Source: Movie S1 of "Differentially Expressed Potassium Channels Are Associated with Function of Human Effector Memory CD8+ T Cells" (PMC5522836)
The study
The authors sort effector memory CD8+ T cells from the blood of healthy people into two subsets, with high or low IL-7 receptor alpha (IL-7Rα), and compare their potassium channels (Kv1.3 and KCa3.1), proliferation, cytokine production and motility.

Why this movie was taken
It is one of a set comparing the two subsets on different coatings. Here, IL-7Rα-high cells, freshly sorted and not stimulated through the T cell receptor, are on a flat polymer surface coated with the adhesion molecule ICAM-1, without the chemokine SDF-1α, under agarose. Single panel, transmitted-light DIC, 40× objective, no fluorescent marker. The methods give one image every 15 s for 10 min, which fits the 40 frames. The legend mentions a 10 µm scale bar and a clock, but neither is visible in the frames seen.

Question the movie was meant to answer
How do these cells behave on ICAM-1 over time: do they change shape or position, and how much does this vary from cell to cell?

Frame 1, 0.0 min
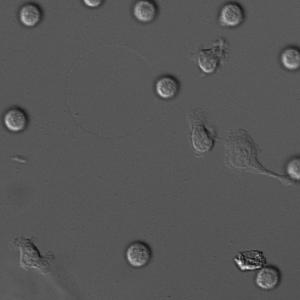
The system is a set of human effector memory CD8+ T cells, the IL-7Rα-high subset, lying between agarose and a surface coated with ICAM-1. T cells grip ICAM-1 through the integrin LFA-1, which is mostly in a low-affinity state at rest. Chemokine or T cell receptor signals normally activate it from inside the cell, and bound LFA-1 then links to actin. Actin polymerisation can push a thin lamellipodium forward while myosin II contracts the rear into a uropod. Here both SDF-1α and receptor stimulation are absent, so the movie asks how much adhesion, spreading and crawling ICAM-1 supports by itself. It cannot show potassium channel activity directly.

The population is already split. About ten cells, some cut by the field edge, are smooth spheres with no visible protrusion, as expected if their LFA-1 is weakly engaged. Four others have flattened or polarised, which implies grip on the coating: one has a broad thin sheet and a long tapering tail, its pear-shaped neighbour has a faint lamella beyond the cell body, and two more are irregular with ruffled edges. These probably began with more active LFA-1, though differences in activation history or contact with the coating could also explain the split. A single frame cannot tell whether the polarised cells are migrating or only spread.

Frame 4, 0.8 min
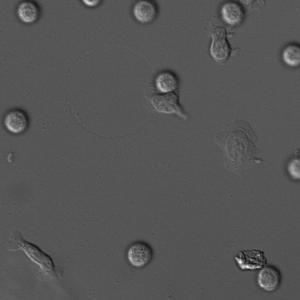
On the ICAM-1 coating, at least one cell is crawling without SDF-1α or receptor stimulation. The pear-shaped cell travels about two cell diameters in 45 s, roughly 20 µm/min if a resting cell is 7–8 µm wide. It compacts, spreads into a broad sheet, then narrows with a trailing tail against a round neighbour. This suggests fast turnover of LFA-1 bonds: actin extends the front while myosin II probably pulls the rear free. Without an uncoated control, the movie does not show that ICAM-1 itself is what permits the crawling.

The large spread cell uncouples these steps. Its long tail shortens to a stub within 45 s, yet its body barely advances and thin lamella now surrounds much of it. The rear has released, but adhesion and protrusion probably lack one dominant direction. The upper ruffled cell re-forms a single front and creeps less than a diameter, its smooth round body trailing; the lower-left cell mainly elongates.

The round cells stay spherical. The contacted one shifts slightly after the crawler arrives, perhaps pushed, consistent with weak attachment.

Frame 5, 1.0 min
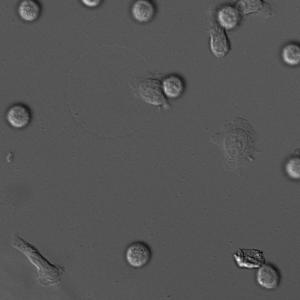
The crawler keeps its direction and speed, so its polarity persists without chemokine. In 15 s its body moves almost one cell diameter past the round neighbour (roughly 20–25 µm/min on the same size estimate), with a thin lamella spreading ahead and the tail drawn up and shortened. Actin-driven protrusion and rear release are therefore closely coupled here, probably through myosin II contraction and LFA-1 unbinding.

The round neighbour shifts the opposite way and now sits beside the crawler's rear. It may be pushed aside, or carried back on the crawler's surface; either fits weak attachment.

The lower-left cell now looks polarised rather than merely elongated: its lower end fans into a lamella while the opposite end loses its spikes and narrows. The upper cell retracts its side spikes and extends slightly toward its round neighbour, as another flattened cell enters from above. The large spread cell draws in its stub but barely advances. The other round cells remain spherical.

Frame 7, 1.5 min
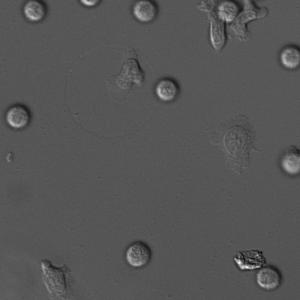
The crawler keeps moving at nearly 20 µm/min on the ICAM-1 coating, but without chemokine its direction is not fixed. Its tail, still touching the round neighbour at 1.2 min, is drawn in by 1.5 min, and the body becomes triangular with thin lamellae at two corners. Two actin-driven fronts are probably competing before one wins.

The lower-left cell now proves migratory. Its long tail collapses to a knob within 15 s, then follows more slowly as the body advances past the field edge, which fits abrupt rear release, probably by myosin II.

Near the top, the ruffled cell elongates past its round neighbour, while the second flattened cell extends several lobes without a clear single front. The large spread cell resorbs its stub while its lower margin holds where it was. Its body has edged only about a third of a diameter since the start, so it may be migrating slowly with a rear that is still held.

The crawler's round neighbour, displaced by about a third of a diameter during contact, slides back to within about a tenth of a diameter of its starting place once the crawler leaves. Untouched spheres also shift, some by up to a quarter diameter, so drift is not excluded. A push followed by recoil of a loosely held cell fits better, since this sphere had been nearly still before contact.

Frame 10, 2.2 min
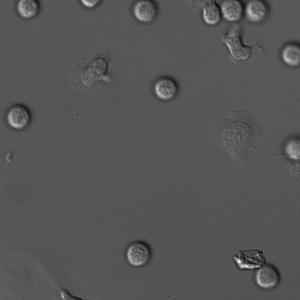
The crawler resolves its competing fronts. It first extends down and left, then swings up and left, and by 2.2 min one broad lamella leads while only a small knob trails. The turn costs some speed: about 15 µm/min over the interval, recovering to nearly 20 µm/min in the last 15 s. Without chemokine, steering probably depends on which actin-rich front outgrows the others.

The second flattened cell near the top goes through the same selection: it draws in its lobes, forms one front and crawls clear of its round neighbour. The ruffled cell keeps its original polarity and crawls the other way. Its lamella leads up past that neighbour, and its smooth, rounded rear is drawn up about one diameter behind it. A further sphere slides into view there by about half a diameter, perhaps dragged by the second cell's tail.

The lower-left cell is almost out of view, its knob still trailing. The large spread cell edges upward about 0.3 diameter under a wider sheet. The sphere at the right edge shifts over half a diameter and stays round; the thin material appearing behind it may be the lamella of a flattened neighbour partly under it. Most other spheres barely move.

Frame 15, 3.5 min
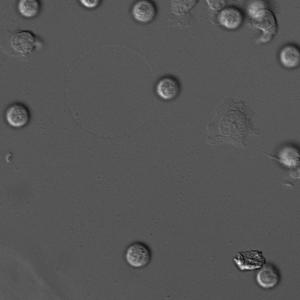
Crawling on ICAM-1 without chemokine is now sustained. The crawler keeps its leftward-upward front for 75 s and covers about three diameters, still near 20 µm/min. It cycles between a broad sheet, a squared rear and a compact body with a trailing knob, which fits repeated rounds of actin protrusion and rear contraction.

The second flattened cell keeps moving but reverses. It turns beside a sphere at the right, swings its tail behind, then heads back up and by 3.5 min is curled against a round neighbour, which loses focus; the cell is probably slipping partly beneath and lifting it. With no chemokine gradient, contact or chance may redirect it. The ruffled cell has crawled out past the top edge.

The large spread cell draws its lower tip in steadily, by about 0.8 diameter, as the nuclear region advances about half a diameter (near 3 µm/min). It is therefore migrating, but slowly, and its rear is catching up with a body that had moved ahead of it.

At the right edge, a thin spike extends beside the sphere and appears to run beneath it toward flattened material at the field edge, so a spread neighbour is its likelier source. The sphere itself stays round. The lower-left cell has left view; most spheres remain nearly still, while flattened cells appear at the top edge.

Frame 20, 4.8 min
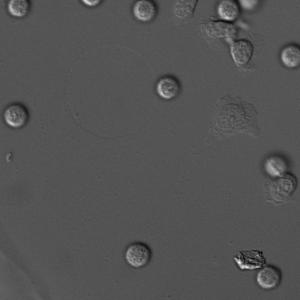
Crawling on ICAM-1 continues as motile cells pass through: the leftward crawler exits the field within about 30 s, still with a tail behind it, while new motile cells come into view. Near the top, a flattened cell comes down past a round neighbour, elongates and leads with a small lamella. The second flattened cell uncurls and slides the other way. The two cross, the newcomer's narrow rear still touching the other, and neither stalls, so contact alone does not stop polarised cells here.

At the right edge, a well-spread cell emerges from beside and beneath the sphere and fans a lamella down and left. The sphere shifts about 0.7 diameter in the same general direction and ends blurred, probably carried or lifted rather than crawling. The thin spike beside it has gone, consistent with a process of the spread cell being drawn in.

The large spread cell advances only about a quarter diameter, roughly 2 µm/min, while a drawn-out rear corner persists for about 45 s and then broadens. That supports slow rear release. Most other spheres hardly move.

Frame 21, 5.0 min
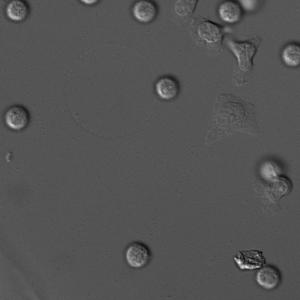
The cell moving down after the crossing extends its front faster than it frees its rear. In 15 s its leading lamella advances about two-thirds of a cell diameter. Its back edge hardly moves and is stretched into two corners, one pointing at the cell it crossed. This suggests that actin protrusion continues while LFA-1 bonds, or the lingering cell contact, still hold the rear. The other cell moves about half a diameter away, shortening behind its own lamella as a small tail remains near the round neighbour. The bodies now seem separated, so any attachment between them was brief.

At the right edge, the sphere shifts about a third of a diameter in the same general direction as the spread cell touching it and blurs further. It is probably being carried or lifted, which strengthens the case for passive movement.

The large spread cell barely advances, while one rear corner is again drawn out, consistent with slow release. The other spheres shift only slightly.

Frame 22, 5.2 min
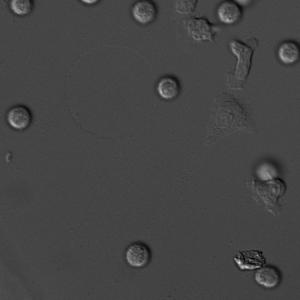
The descending cell shifts from front extension to pulling its bulk forward. The lamella's tip gains only about a fifth of a diameter, while the thick body flows almost half a diameter into the sheet laid down earlier. The stretched rear narrows: one corner rounds into a blunt knob and the other thins to a faint remnant. Myosin II probably contracts the rear as LFA-1 bonds fail, though the knob has barely advanced, so release is incomplete.

The cell it crossed moves away by about 0.4 diameter, and its tail shortens at a similar pace: better-coupled front and rear.

The large spread cell narrows its leading sheet to a blunt apex while its rear corners mostly hold. Its front may be losing width as the rear resists. The two lamellae now nearly meet.

At the right edge, the spread cell fans out in two directions and advances about a quarter diameter. The blurred sphere shifts with it, again favouring passive carriage. The lower-right sphere shows a slight bulge, too small to call polarisation.

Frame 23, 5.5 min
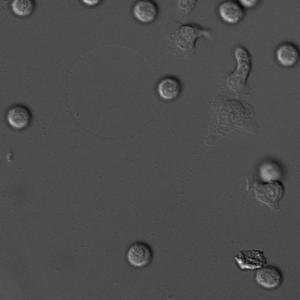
The descending cell now moves its rear faster than its front. Its thin rear remnant disappears and the blunt knob advances about a third of a diameter, while the cytoplasm ahead widens into the lamella. This reverses the earlier lag and fits myosin II contraction as the last rear LFA-1 bonds fail, leaving a narrow, uropod-like tail.

The cell it crossed shows the opposite phase: its body moves about 0.6 diameter (near 20 µm/min) behind a broad sheet, but its rear is drawn into a thin tail. Its front and rear are therefore less steadily coupled than at 5.2 min.

The large spread cell regains width at its front, so its narrowing was temporary. Its rear corner still holds, and fine ridges along the concave rear edge may mark tension.

At the right edge, the spread cell draws in its sheet, leaving a thin strand, probably a retraction fibre. Neither its body nor the blurred sphere moves appreciably, so this step neither supports nor weakens the idea that the sphere is carried. Other spheres remain round.

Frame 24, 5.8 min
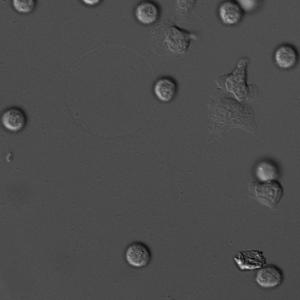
The descending cell has reached the large spread cell, and its single front is probably giving way to competing ones. Its tail end advances about half a diameter and thins as cytoplasm moves forward, consistent with continued myosin II contraction. The body broadens into a triangle against the spread cell's leading side, with thin lamella on both flanks. Contact may be limiting forward protrusion, though earlier crawlers also formed competing fronts without touching another flattened cell.

The large spread cell does not advance at the contact, but its lower-left rear corner draws in slightly, so rear release is slow rather than absent.

The cell from the earlier crossing now recovers its rear: its body advances about 0.4 diameter as its tail tip catches up by about half a diameter, behind a wide sheet.

The right-edge spread cell loses its retraction strand. Its blurred neighbour shifts no more than untouched spheres do, giving no further support for carriage. At the top edge, the sphere that lost focus when a flattened cell curled against it at 3.5 min remains blurred, so it probably still sits above the surface, which fits weak adhesion.

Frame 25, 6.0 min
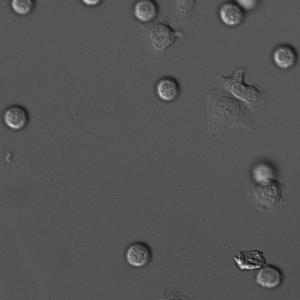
The descending cell settles the competition I described at 5.8 min: its right-hand front wins. Its thick cytoplasm flows about 0.6 diameter that way behind a thin lamella, while the opposite flank shrinks to a pointed corner and the tail tip follows by about half a diameter. Actin protrusion probably dominates on one side while myosin II draws in the rest. The cell turns along the large spread cell's border rather than advancing across it, which supports contact steering it, though chance selection of a front remains possible.

The large spread cell extends a faint sheet beside the contact. Its right rear corner draws in slightly but stays attached, and the left corner still holds, so both continue to anchor the rear.

The cell from the earlier crossing becomes more compact and moves about 0.7 diameter (near 20 µm/min), its tail keeping pace: front and rear are now well coupled.

The right-edge spread cell thins and spreads at its margins without clear net movement. Another flattened cell appears at the lower field edge, while most spheres stay round.

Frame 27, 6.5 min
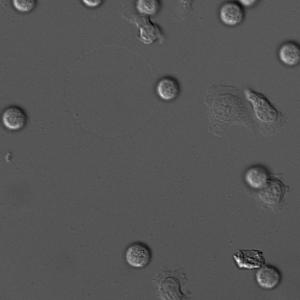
The descending cell completes its turn and slides down the large spread cell's flank, strengthening the case that contact steers it. Its pointed corner is absorbed within 15 s, then its tail advances about half a diameter as a broad lamella fans downward. The body covers nearly one diameter in 30 s (about 15 µm/min), consistent with actin protrusion at one front and myosin II contraction behind. As it moves past, the spread cell draws its lower-left corner in by about a third of a diameter and forms arc-like ridges in its leading sheet, probably actin ruffles.

Near the top, the cell from the crossing loses its lower sheet, extends a new one up and left against a sphere, and slows to roughly 10 µm/min: reorientation again costs speed. The sphere moves about 0.3 diameter away from it after staying within about a tenth of a diameter since the start, so a push is likely.

The lower-edge cell is a true crawler, its lamella advancing nearly a diameter ahead of its body. The right-edge sphere refocuses, probably resettling, and keeps moving down and left as its spread neighbour edges the other way, which argues against simple carriage. The lower-right sphere's bulge disappears.

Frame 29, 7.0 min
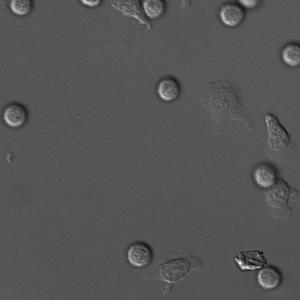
Cells that had been slowed by contact or turning are again crawling quickly on ICAM-1. The descending cell detaches from the large spread cell and covers about 1.3 diameters in 30 s (near 20 µm/min). Its tail leaps almost a diameter in the first 15 s, compacting the body, then slows as the cell lengthens behind a new lamella. This fits a burst of rear release, probably by myosin II. It keeps heading downward after contact ends, so polarity outlasts the steering.

The large spread cell advances about a quarter diameter the opposite way. Its left rear corner recedes while the right one sharpens into a point, so the right corner still resists release.

The top cell regains speed past its sphere and partly leaves the field, its rear thinning to a tail; the sphere is shifted a further 0.3 diameter aside as it passes. The lower cell advances about 0.75 diameter behind a broad, arc-like lamella, trailing a short, stranded tail.

At the right edge, the spread cell extends a lower lamella and a side spike. Its sphere shifts with it by about a third of a diameter, more than most untouched spheres do, partly reviving carriage.

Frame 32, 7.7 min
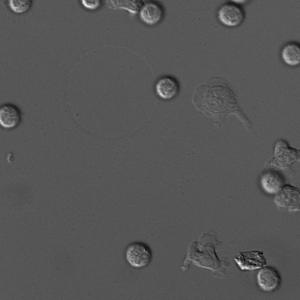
Contact and turning again break up fast crawling on ICAM-1. The lower cell covers about a diameter in 30 s, then slows to about 0.4 diameter in the next 15 s as its body, now bent, spreads into a triangle with lamella above and to the side. Its tail knob closes most of a diameter and then slows with the body. Competing actin fronts probably divide traction, while LFA-1 bonds hold the rear.

The descending cell manages only about 0.8 diameter in 45 s, roughly 8 µm/min. Its tail catches up into a blunt lobe, and as it reaches the right-edge sphere its front splits to either side. Contact may cause this, but the lower cell splits without touching a neighbour.

The large spread cell commits to one rear: its right corner, with the tip fixed, is drawn into a tapering tail while the left recedes and the body advances about a third of a diameter behind a fan with concentric ruffles.

The right-edge spread cell compacts and moves outward. Its sphere travels with it by about 0.4 diameter, strengthening carriage, though the arriving cell could also push it.

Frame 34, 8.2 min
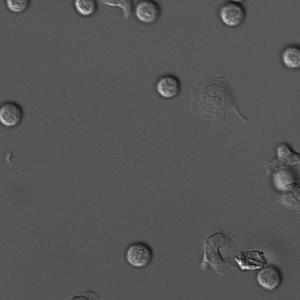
The lower crawler frees its rear before its front has settled on one direction. In the first 15 s its tail knob jumps about 0.7 diameter and the triangular body narrows, which fits abrupt LFA-1 release under myosin II contraction. The knob then stalls while the cytoplasm curves into a C, with thin lamella filling the hollow that faces the refractile particle. Lamella also rims the curled upper arm, so protrusion is spread along a wide arc and neither direction has clearly won.

At the right edge, the descending cell narrows as its lamella extends around the sphere. The sphere moves over half a diameter outward and blurs, while its spread neighbour shifts less. This favours pushing or lifting by the arriving cell, perhaps from beneath, over carriage by the neighbour.

The large spread cell's tail thins, then its tip recedes about a third of a diameter, while its front barely advances: slow rear release is finally under way. Another flattened cell enters at the lower edge; untouched spheres stay round.

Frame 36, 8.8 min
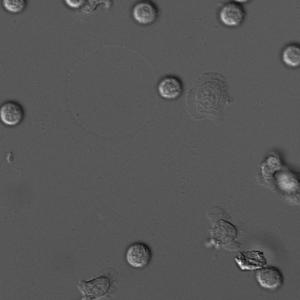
The large spread cell at last frees its rear, in one abrupt step. Its tail tip snaps in by almost a diameter within 15 s and leaves a nub, consistent with myosin II tension breaking the last LFA-1 bonds. Yet the body barely advances. The cell becomes nearly circular as thin lamella spreads toward the nearby sphere, so rear release alone does not limit its speed; weakly focused protrusion probably does too.

The lower crawler settles on its curled upper arm as its front. Cytoplasm first drains into that arm, then the tail knob jumps about 0.75 diameter, leaving a compact body with a faint sheet ahead and a smaller one near the particle.

At the right edge, the descending cell rounds the sphere's near side; the sphere hardly shifts, so displacement is not constant. At the top, a crawler draws in its tail as the sphere ahead moves nearly half a diameter away, beyond most untouched drift, favouring pushing. The newest lower-edge cell crawls inward with a two-cornered rear.

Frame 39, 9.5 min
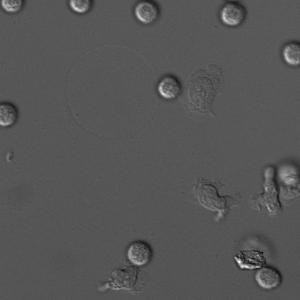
Crawling on ICAM-1 stays vigorous, and front competition recurs even in a moving cell. The lower crawler covers about 1.6 diameters in 45 s (near 16 µm/min) while its tail knob follows by only about 1.1, so the short tail is stretched as its front splits into a heart shape. Most cytoplasm then enters the left lobe, but lamella persists on both, so the upper arm's win at 8.8 min was only temporary.

At the right edge, the descending cell squeezes past the sphere by elongating. Its front advances over a diameter while its rear knob, probably a uropod, moves less than half. The sphere shifts slightly the opposite way, so sustained pushing looks unlikely.

The lower-edge cell resolves two rear corners into one tail and reaches a round cell, which barely moves. The large spread cell loses its circular outline: its right side draws in, a new rear point forms and its body advances about a third of a diameter. Polarity thus returns after rear release, but slowly.

The top crawler has left view. Untouched spheres remain unpolarised, keeping the population split.

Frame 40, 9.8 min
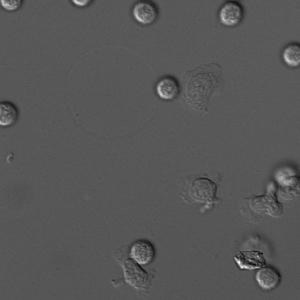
Crawlers on ICAM-1 end the movie retracting their rears while their fronts reorganise. The lower crawler loses its heart shape as both lobes merge into a compact body. That body advances about 0.4 diameter while the tail knob closes about 0.6, consistent with myosin II contraction as rear LFA-1 bonds release. Lamella remains on its left and upper sides, so no single front has clearly won.

The descending cell pulls its knob in by about 0.6 diameter while its lower tip barely moves. Cytoplasm fills a leftward sheet instead, turning the cell away from the right-edge sphere, which hardly shifts.

The lower-edge cell slides against its round neighbour and stretches across its former axis, with lamella at both ends; contact may be splitting its front. Its tail shrinks to a faint remnant. The neighbour, almost motionless for the whole movie, is now about 0.2 diameter from its resting place, which fits a gentle push.

The large spread cell blunts its new rear point within 15 s but scarcely advances, so the returning polarity I described was weak. Spheres stay unpolarised to the end: on ICAM-1 without chemokine, only some cells crawl.

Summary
IL-7Rα-high effector memory CD8+ T cells on ICAM-1 behave as two populations. Ten of the fourteen cells first in view are smooth spheres that probably engage LFA-1 weakly; the others flatten, and most of those crawl without SDF-1α or receptor stimulation. Because crawlers pass through the field, roughly as many flattened cells as spheres are seen by the end, though some may be re-entering. In crawlers, a thin lamella advances, cytoplasm flows into it and the tail is drawn in, consistent with actin protrusion, myosin II contraction and turnover of LFA-1 bonds; none of these molecules is imaged.

The first crawler moves at about 20 µm/min by 0.8 min, slows while competing fronts resolve (1.5–2.2 min), then leaves after 3.5 min. A ruffled cell crawls out past the top edge by 3.5 min. Another crawler passes a motile neighbour near 4.8 min, turns along the large spread cell (5.8–6.5 min), then slows beside a sphere. Crawlers entering from below from 6.0 min repeatedly split and re-form fronts. The large spread cell creeps steadily, netting about three resting-cell diameters over the movie, and scarcely advances when its tail snaps in (8.2–8.5 min). Untouched spheres remain unpolarised through 9.8 min.

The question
These cells do change shape and position on ICAM-1, but only some of them. Crawlers cycle through sheet, triangle and compact tailed forms at roughly 8–20 µm/min; one spread cell averages about 2 µm/min. Spheres stay round: two interior ones stay within about a tenth of a diameter until touched, others drift by a fraction of a diameter, and one at the right edge is moved over a diameter beside a spread neighbour. The movie answers this clearly for behaviour within the field: compare 0.0, 3.5, 5.5, 7.7 and 9.8 min. It answers only partly how common each behaviour is, because cells are few, several enter or leave, and speeds rest on an assumed cell size. It cannot show whether motility depends on ICAM-1, high IL-7Rα or potassium channels. In the matching movies, most IL-7Rα-low cells on ICAM-1 are spread but hardly relocate, and nearly all IL-7Rα-high cells with SDF-1α are flattened and motile; these are single fields, so they only suggest such dependence.

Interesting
First, no untouched sphere becomes a crawler in 10 min, even though others crawl on the same coating. In earlier work on activated human T cells, only about 19% migrated on ICAM-1 (PMC3428288), so partial responses are not unusual. The states may reflect stable differences in LFA-1 activation or history, or unequal contact with the coating. I am confident of the split, not the cause. Longer imaging with an antibody against active LFA-1, plus interference reflection to show contact, would test this.

Second, the large spread cell scarcely advances when its tail snaps in (8.2–8.5 min). Diffuse protrusion may limit its speed as much as adhesion does. Confidence is moderate for one cell. Imaging F-actin and myosin II, with traction forces and graded ICAM-1 density, could separate these limits.

Third, crawlers turn along or pass neighbours rather than stopping (4.8–6.5 and 9.5–9.8 min), and spheres that had been nearly still are displaced when a crawler reaches them; two then slide back to within about a tenth of a diameter (0.8–1.5 and 6.3–8.8 min). Pushing of loosely held cells is likely, and the agarose may return them. Contact may also bias front choice, but fronts split without contact too, so confidence there is low. Many tracks comparing turns near cells, inert beads and open surface would test it; blocking LFA-1 on the neighbours could ask whether cell adhesion contributes.

